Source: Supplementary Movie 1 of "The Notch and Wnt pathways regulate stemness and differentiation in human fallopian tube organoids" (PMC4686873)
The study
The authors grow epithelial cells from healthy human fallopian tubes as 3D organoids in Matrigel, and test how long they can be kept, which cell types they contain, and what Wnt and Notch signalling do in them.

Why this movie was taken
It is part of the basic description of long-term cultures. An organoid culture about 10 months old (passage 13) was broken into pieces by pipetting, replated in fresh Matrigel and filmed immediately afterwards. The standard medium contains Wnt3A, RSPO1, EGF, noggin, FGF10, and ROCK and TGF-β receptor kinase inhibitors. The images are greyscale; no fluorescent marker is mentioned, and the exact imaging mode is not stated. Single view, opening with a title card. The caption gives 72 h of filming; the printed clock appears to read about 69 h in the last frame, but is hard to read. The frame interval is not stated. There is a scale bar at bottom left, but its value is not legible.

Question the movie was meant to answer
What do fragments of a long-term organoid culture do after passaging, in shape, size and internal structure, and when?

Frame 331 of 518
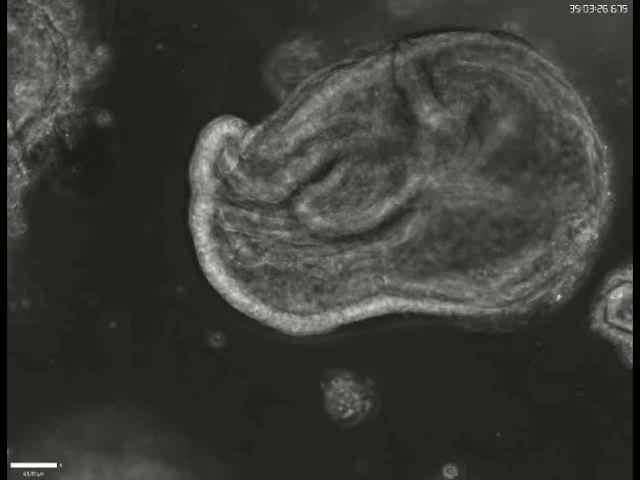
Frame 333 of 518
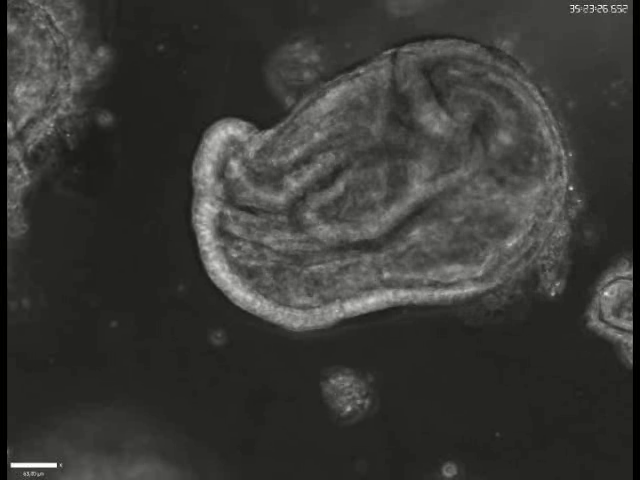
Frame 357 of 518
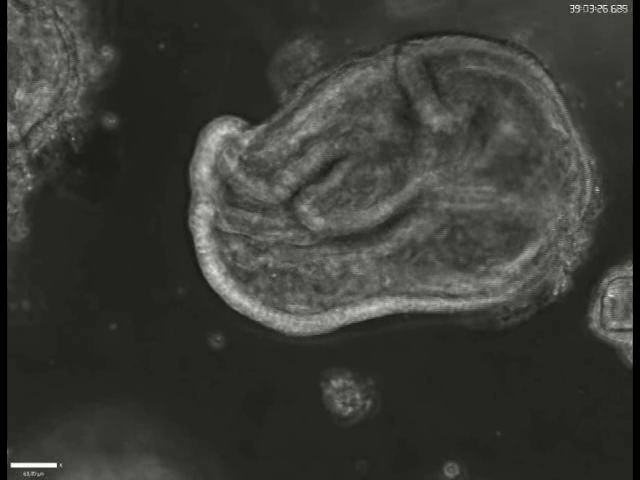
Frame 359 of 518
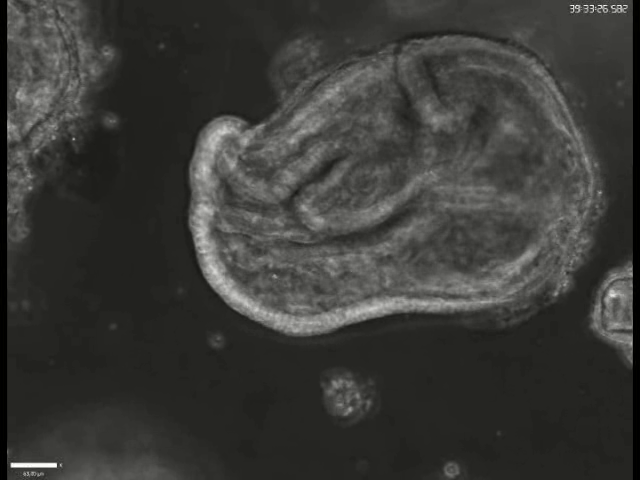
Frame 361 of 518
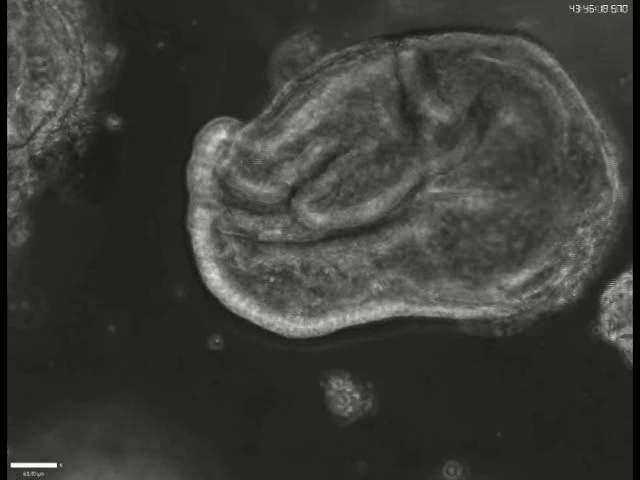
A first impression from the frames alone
Repeated slow swelling, abrupt partial collapse and refilling. The frames show hours of outward movement interrupted by recoils within minutes near 35, 47 and 57-58 h, each followed by renewed swelling. The two visible intervals are about 10-12 h. In other fluid-filled epithelial cysts, secretion, rupture and resealing produce such cycles. The inference is that passaged tubal epithelium secretes fluid against a barrier that fails and repairs repeatedly. The printed clock changes its seconds offset at the two skips, which suggests separate acquisition runs, and no collapse visible in the movie falls at a restart, so handling is a weaker explanation. Enlargement after passaging is therefore not steady growth.

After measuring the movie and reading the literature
Tubal organoid repeatedly swells, collapses and refills
One cultured piece of human fallopian tube lining swelled for hours, suddenly shrank within about 10 to 20 minutes and swelled again, three times in one movie, perhaps because trapped fluid leaked out and the wall resealed, which was not tested.

Leak, resealing and secretion are untested: there is no dye, no 3D volume, no drug, and one frame per ten minutes. What is seen is this. After passaging, the large fragment closes, and from about 20 h its thinner right end balloons outward. The swelling is interrupted three times in this one organoid. Between 35:03 and 35:13 it loses about 16% of its outline area; between 47:16 and 47:36 about 5%; between 57:46 and 57:56 at least 11%. The last two are lower bounds because the wall touches the picture edge. After each loss, enlargement resumes over hours. The intervals, about 12 and 10.5 h, are too few to claim a rhythm.

Optical flow shows the thin end moving inward by up to about 20 px, and the thick left end by at most 4 px the other way, so the tissue converges; a quiet frame pair shows almost none. The left organoid moves under 2 px. The right neighbour moves about 3 to 6 px, mostly towards the shrinking organoid, and the left organoid loses some sharpness at the first recoil, so slight refocusing there is possible. The printed clock runs on through all three recoils; the two restarts lie elsewhere. The second recoil is weak, and its middle frame is an interlaced blend.

Movie 2 holds one related event: an out-of-focus cyst crumples within a few frames and later enlarges, while the solid mass beside it does not. Flow is noisy there, and no repeat was seen. Movie 3 shows no collapse but covers part of one organoid.

Filling, leak, reseal and refill fits best. Cell doubling takes 3.5–5 days, too slow for these changes. Contraction of a sealed bag should bulge elsewhere, which is not seen in this plane, but other planes are unseen. After two of three recoils, debris fringes the lower-right wall, near the fragment's former open edge. A weak healed seam is possible, but no opening was seen and fine texture gave no consistent warning.

The authors noticed pulsing: the caption says 'a pulse-like growth pattern'. In the passages, figures and supplement text examined, they do not time, plot or explain it. The same inflate, collapse and refill cycle is described in pancreas-derived organoids and Hydra. This is a real, partly reported example, in one tubal organoid, of a known behaviour. For this organoid, outline size at one time is a poor measure of growth. Dextran in the lumen with fast 3D imaging would test the leak and its site.

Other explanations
Active contraction with no leak (about 10%): a sealed lumen should bulge elsewhere; no bulge in this plane, z unseen. ROCK inhibitor in the medium (background) argues mildly against. Contraction that triggers a leak fits the main reading.
Focus or tilt change as the whole cause (about 4%): converging flow in this organoid and hours-long recovery argue against; sharpness of the left organoid does fall by about 20% across 331–333, so a minor contribution is possible.
Handling, medium or temperature event (about 4%): clock continuous in 3 of 3, and the left organoid moves under 2 px; an undocumented event is not excluded, and no area was measured for the other organoids.
Editing or codec artefact (about 1%): blended frames exist (382, 440, 444, 448) but collapsed states persist for hours.
Fluid escaping into a neighbouring cavity rather than into Matrigel cannot be told apart.

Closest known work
Nearest, PMC7903752 (opened by keyword): pancreas and cholangiocarcinoma organoids; 'inflates and then suddenly collapses to about its initial size before it starts to expand again', explained by osmotic pressure, rupture and deflation. Same behaviour and explanation. Differs: tissue; collapse there near complete, here partial; oscillation there frequent mainly below 400 µm. What is left as new is only the tissue and the timing and amplitude in one human tubal organoid.
PMC8664257 (opened): Hydra spheroids inflate osmotically, rupture and deflate; different animal.
PMC11925399 (opened): Hydra rupture holes form at actin foci, mainly at the future head site; nearest to the recurring-site idea, but not a wound seam.
PMC6423033 (opened by keyword): tubal organoids filmed during Chlamydia infection; no organoid collapse found.
PMC6773445, PMC12807866, PMC10997591: abstracts in search results only; lumen pressure.
No tubal organoid paper measuring such cycles came up in a limited search.

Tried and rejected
First mask leaked into haze and the neighbour; replaced by a haze-restricted mask, which failed at frame 129 (not used). Edge position is cropped by the image edge from about frame 365, so it was not used for recoils 2 and 3. Texture as a precursor: rose before recoil 2, not clearly before 1 and 3; upper-right texture even rose at recoil 3 (22→33) as that wall came into the box, so texture does not locate a leak. A mask of the Movie 2 cyst gave only 46,538→42,760 px because objects overlap. Growth across the two clock gaps cannot be timed, and collapses hidden there are unknown.

